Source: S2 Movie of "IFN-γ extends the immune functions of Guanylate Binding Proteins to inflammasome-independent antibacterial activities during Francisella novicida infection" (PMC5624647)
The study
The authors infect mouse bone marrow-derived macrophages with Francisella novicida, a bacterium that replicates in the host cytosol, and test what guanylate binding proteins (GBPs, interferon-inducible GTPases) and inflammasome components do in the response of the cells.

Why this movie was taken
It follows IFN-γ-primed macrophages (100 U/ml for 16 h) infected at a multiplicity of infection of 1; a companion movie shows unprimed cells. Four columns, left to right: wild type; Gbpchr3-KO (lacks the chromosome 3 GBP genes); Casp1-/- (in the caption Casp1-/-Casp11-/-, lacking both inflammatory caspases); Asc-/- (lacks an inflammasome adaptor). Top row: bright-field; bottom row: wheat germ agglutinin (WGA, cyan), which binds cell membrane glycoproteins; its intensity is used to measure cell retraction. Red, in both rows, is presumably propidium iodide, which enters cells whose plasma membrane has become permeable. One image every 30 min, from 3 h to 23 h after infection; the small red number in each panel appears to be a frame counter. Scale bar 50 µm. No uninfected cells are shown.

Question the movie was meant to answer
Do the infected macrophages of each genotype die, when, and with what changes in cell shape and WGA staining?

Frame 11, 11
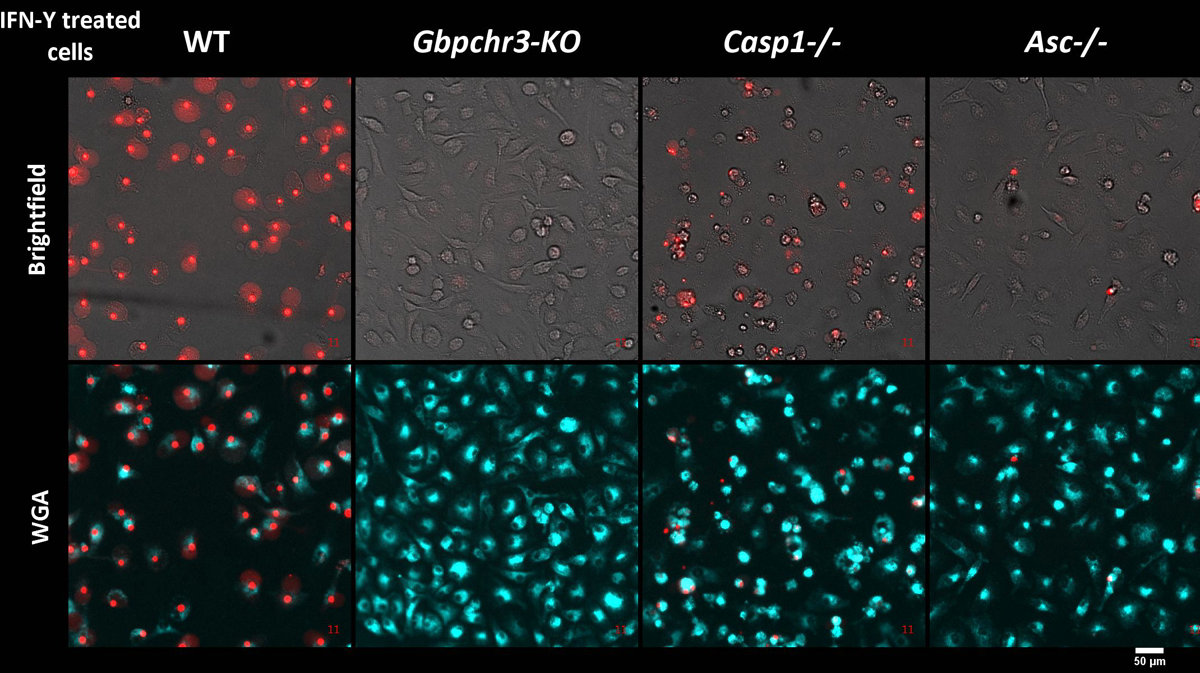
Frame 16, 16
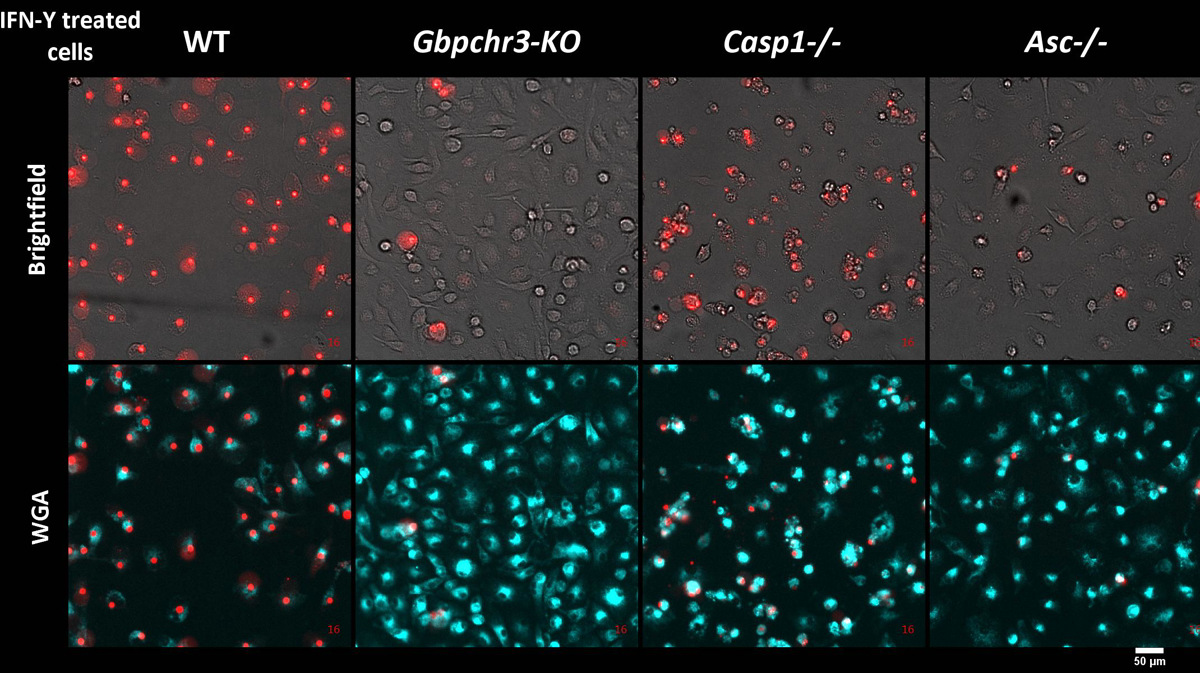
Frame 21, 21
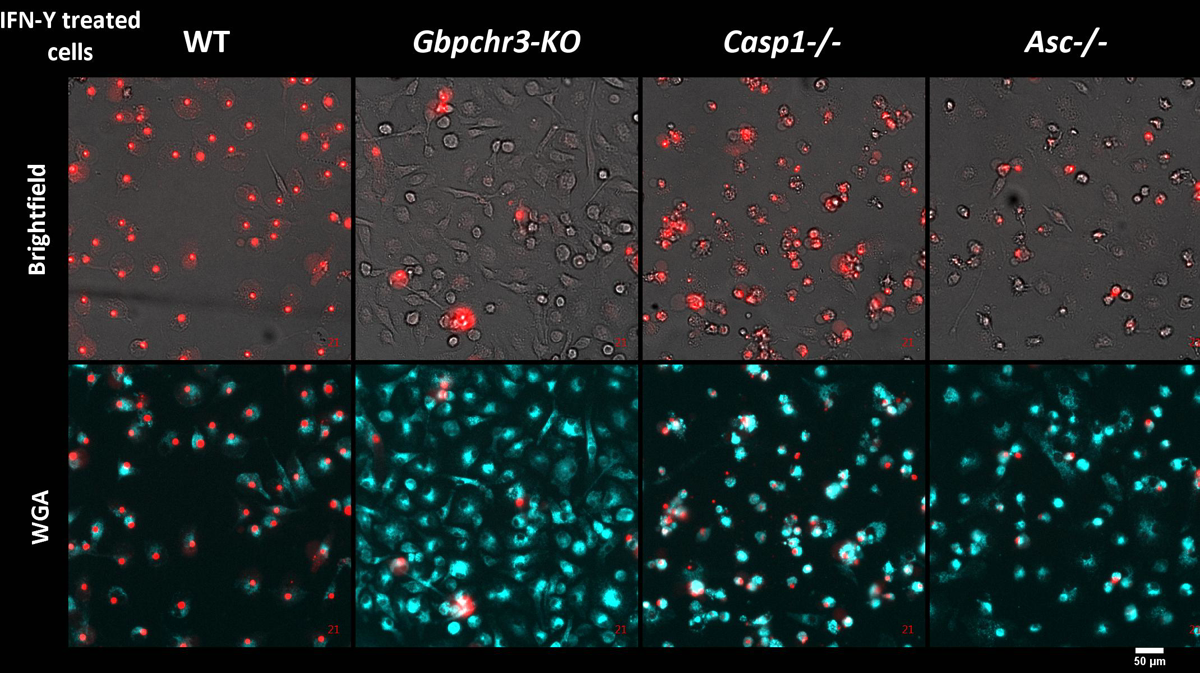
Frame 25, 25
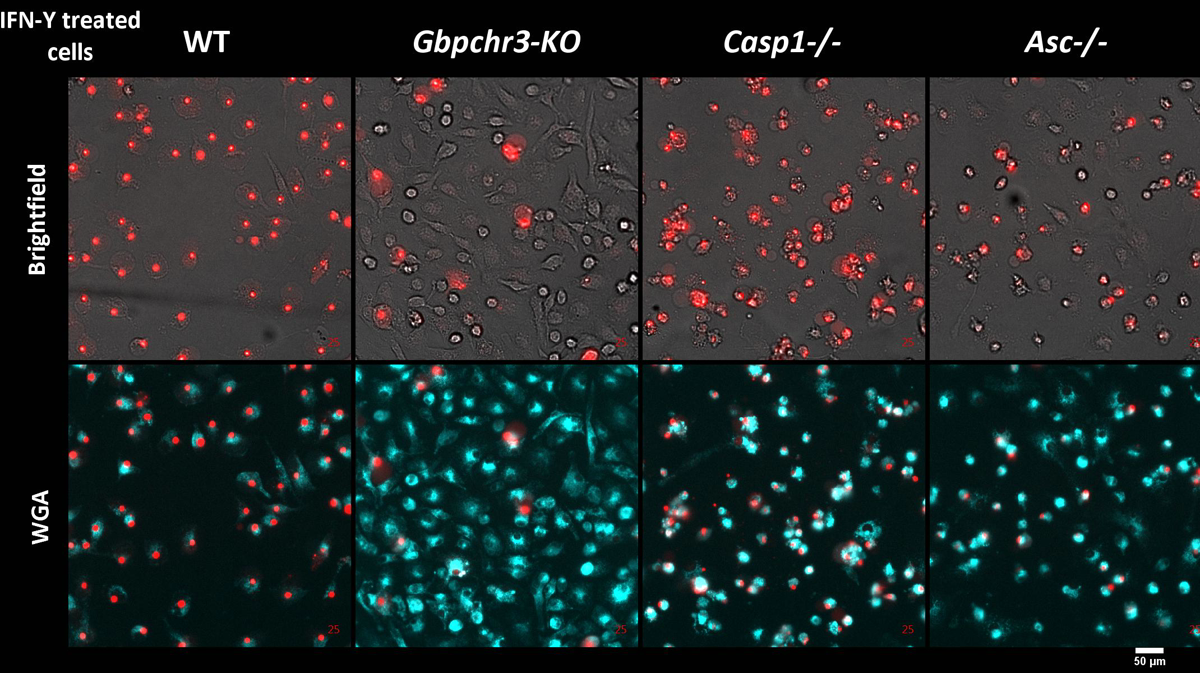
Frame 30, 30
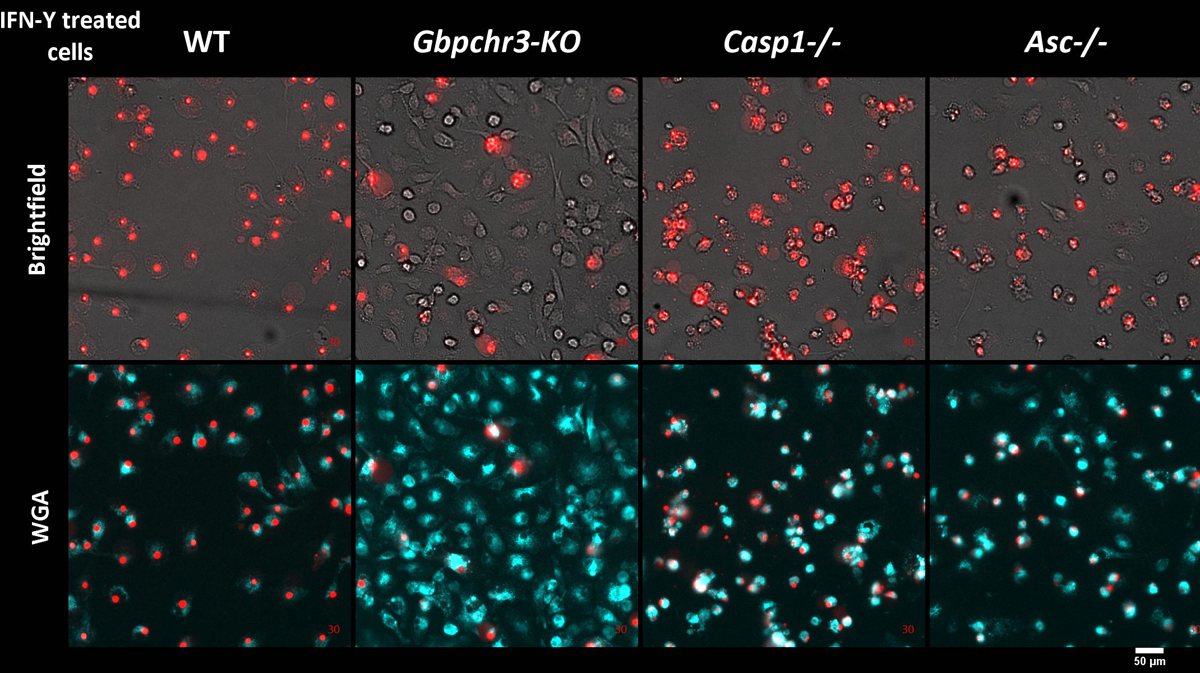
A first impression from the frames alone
Lytic corpse is apparently taken apart and its dye-rich contents carried off by living neighbours. Seen in frames: a cell balloons and fills with dye around frames 16-18, and neighbours with long processes contact it in 19-22. It breaks into bright pieces and collapses, and dye-rich material then lies with a WGA-bright cell some distance away and becomes diffuse. Wild-type corpses stay in place for the whole movie where few living cells remain. Established knowledge: macrophages engulf corpses, and Francisella can pass between macrophages during cell contact. Inference: when GBPs are missing, the survivors may clear lytic remains within hours and could receive live bacteria with them, which would link clearance to later deaths.

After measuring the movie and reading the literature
Neighbouring macrophages pull a burst cell apart
In infected mouse macrophages lacking a set of interferon-induced proteins, one burst cell is hauled away and broken up among its living neighbours within about three hours, and the nucleus of one cell that receives pieces turns red with the 'death dye' and then partly fades while that cell keeps changing shape.

The tests that would settle this were not possible: no z-stack, phagosome marker, phagocytosis blocker, labelled bacteria or density-matched wild-type field exists in these movies.

What is seen is clear. In the interferon-primed Gbpchr3-KO field a round cell turns red at frame 16, balloons, is contacted by processes of its neighbours, moves about 90 µm in three hours and breaks up between frames 21 and 23. Field jitter is at most about 3 px per frame and does not accumulate. Red bits then sit on several cells, and one motile cell carries its spot for 8.5 h. This is one of four corpses followed closely; two others were hauled without break-up and one stayed nearly in place. One corpse in the unprimed movie was also torn apart.

The first reader's 'diffuse' material needs correcting. Two beads touch a WGA-bright cell in frames 23-24; from frame 25 that cell's own nucleus, until then a dark hole, is red. Mean red in the cell rises from 6 to 60 by frame 27 and falls to 17 at frame 40, the nucleus darkens, and the cell keeps changing shape. It may be a living cell stained transiently. But it does not return to baseline, its retention of 0.50 at five hours is only somewhat below the next lowest non-hauled case of 0.62, my test of liveliness was uninformative, and it may have been damaged by its own infection. The second recipient showed no red nucleus. A neighbour in the unprimed movie did, faintly, without observed fading.

The interpretation is partly supported. Dismantling by neighbours is likely; uptake is inferred; most of the dye lost between frames 21 and 23 is unaccounted for, so partial detachment is possible. A role for missing GBPs is not supported: wild-type corpses stay where few live cells remain (PI-negative WGA area 4-5% against 25-28%), and most unprimed Gbpchr3-KO corpses stay too. Passage of bacteria, and clearance leading to death, are untested; neither followed recipient ended as a typical corpse.

The source paper counts PI-positive cells and measures retraction; the text passages and time-lapse figures opened show no clearance. The behaviour is known: macrophages engulf pyroptotic cells, and live cells can rip a necroptotic one apart (PMC6796833); interferon raises uptake of necrotic cells. What remains as possibly new is one recipient nucleus that reddens and fades, not found in a thin search.

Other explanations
1) Corpse detaches and floats off, leaving debris (about 0.15). For: most red vanishes between 21 and 23; frame 21 looks out of focus. Against: compact mass between cells in 22, pieces on several cells in 23, long carriage of one. 
2) Pieces stick outside only (about 0.3). For: beads protrude at W's edge in 24. Against: puncta by 26-27; spot moves with the motile cell to frame 40. 
3) W dies or is permeabilised by its own infection, unrelated to the corpse (about 0.4). For: nuclear plus cytoplasmic PI is the normal death sign; W was unusually WGA-bright beforehand; primed Gbpchr3-KO cells are heavily infected (Fig 5); red does not return to baseline; in the common fading measure W keeps 0.50 of its peak at 5 h, only somewhat below the next non-hauled onset (0.62). Against: onset about 1 h after contact; nucleus dark again at the end; shape changes. 
4) Drift or bleaching: not supported (jitter up to about 3 px; most new PI nuclei keep their peak). 
5) GBP-specific clearance: not supported (density confound; unprimed KO 0.67).

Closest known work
Nearest: PMC6796833 (opened in part): BMDMs engulf pyroptotic and necroptotic cells better than apoptotic ones; pseudopods of L929 cells pull in a necroptotic cell and two live cells rip one apart. Same behaviour. Left as new: an infected, GBP-deficient example, and the red recipient nucleus, not mentioned in the passages read.
PMC3019512 (opened): type I or II IFN pretreatment raises uptake of apoptotic and necrotic cells; no GBP, no Francisella.
PMC5319838 (opened in part): macrophages internalising dead Mtb-infected cells usually die; other bacterium, human cells.
PMC4786427 (opened in part): live Francisella passes between living macrophages; here the donor is dead and bacteria are not visible.
PMC12443744 (opened in part): Francisella-infected viable neutrophils are taken up by macrophages and bacteria grow there.
PMC8738097 (opened, no match to clearance words): GBP-deficient BMDM and F. tularensis.
PMC6499538 (abstract only): transferred Francisella must escape double-membrane vacuoles.

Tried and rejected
Drift. Nearest-blob 'lost' tracks as a clearance rate: mixes merging and hauling. Retention at place does not separate hauling from removal. WGA frame-to-frame correlation to show W is alive: uninformative, medians 0.85 PI-negative and 0.79 PI-positive, W 0.73-0.95. Fading comparison is weak: W retains 0.50 of peak at 5 h; non-hauled onsets in Gbpchr3-KO range from 0.62 (S1) up, but reference numbers are small (2 WT, 4 Asc onsets in S2) and the values below 0.4 (4 of 12 in S2, 3 of 20 in S1) lie at hauled or torn corpses, some counted twice. S1 recipient nucleus: the automatic readout locked onto an adjacent bright corpse, so that case is visual only. A systematic count of reversibly red nuclei was not made. One literature query on reversible PI staining found nothing close.

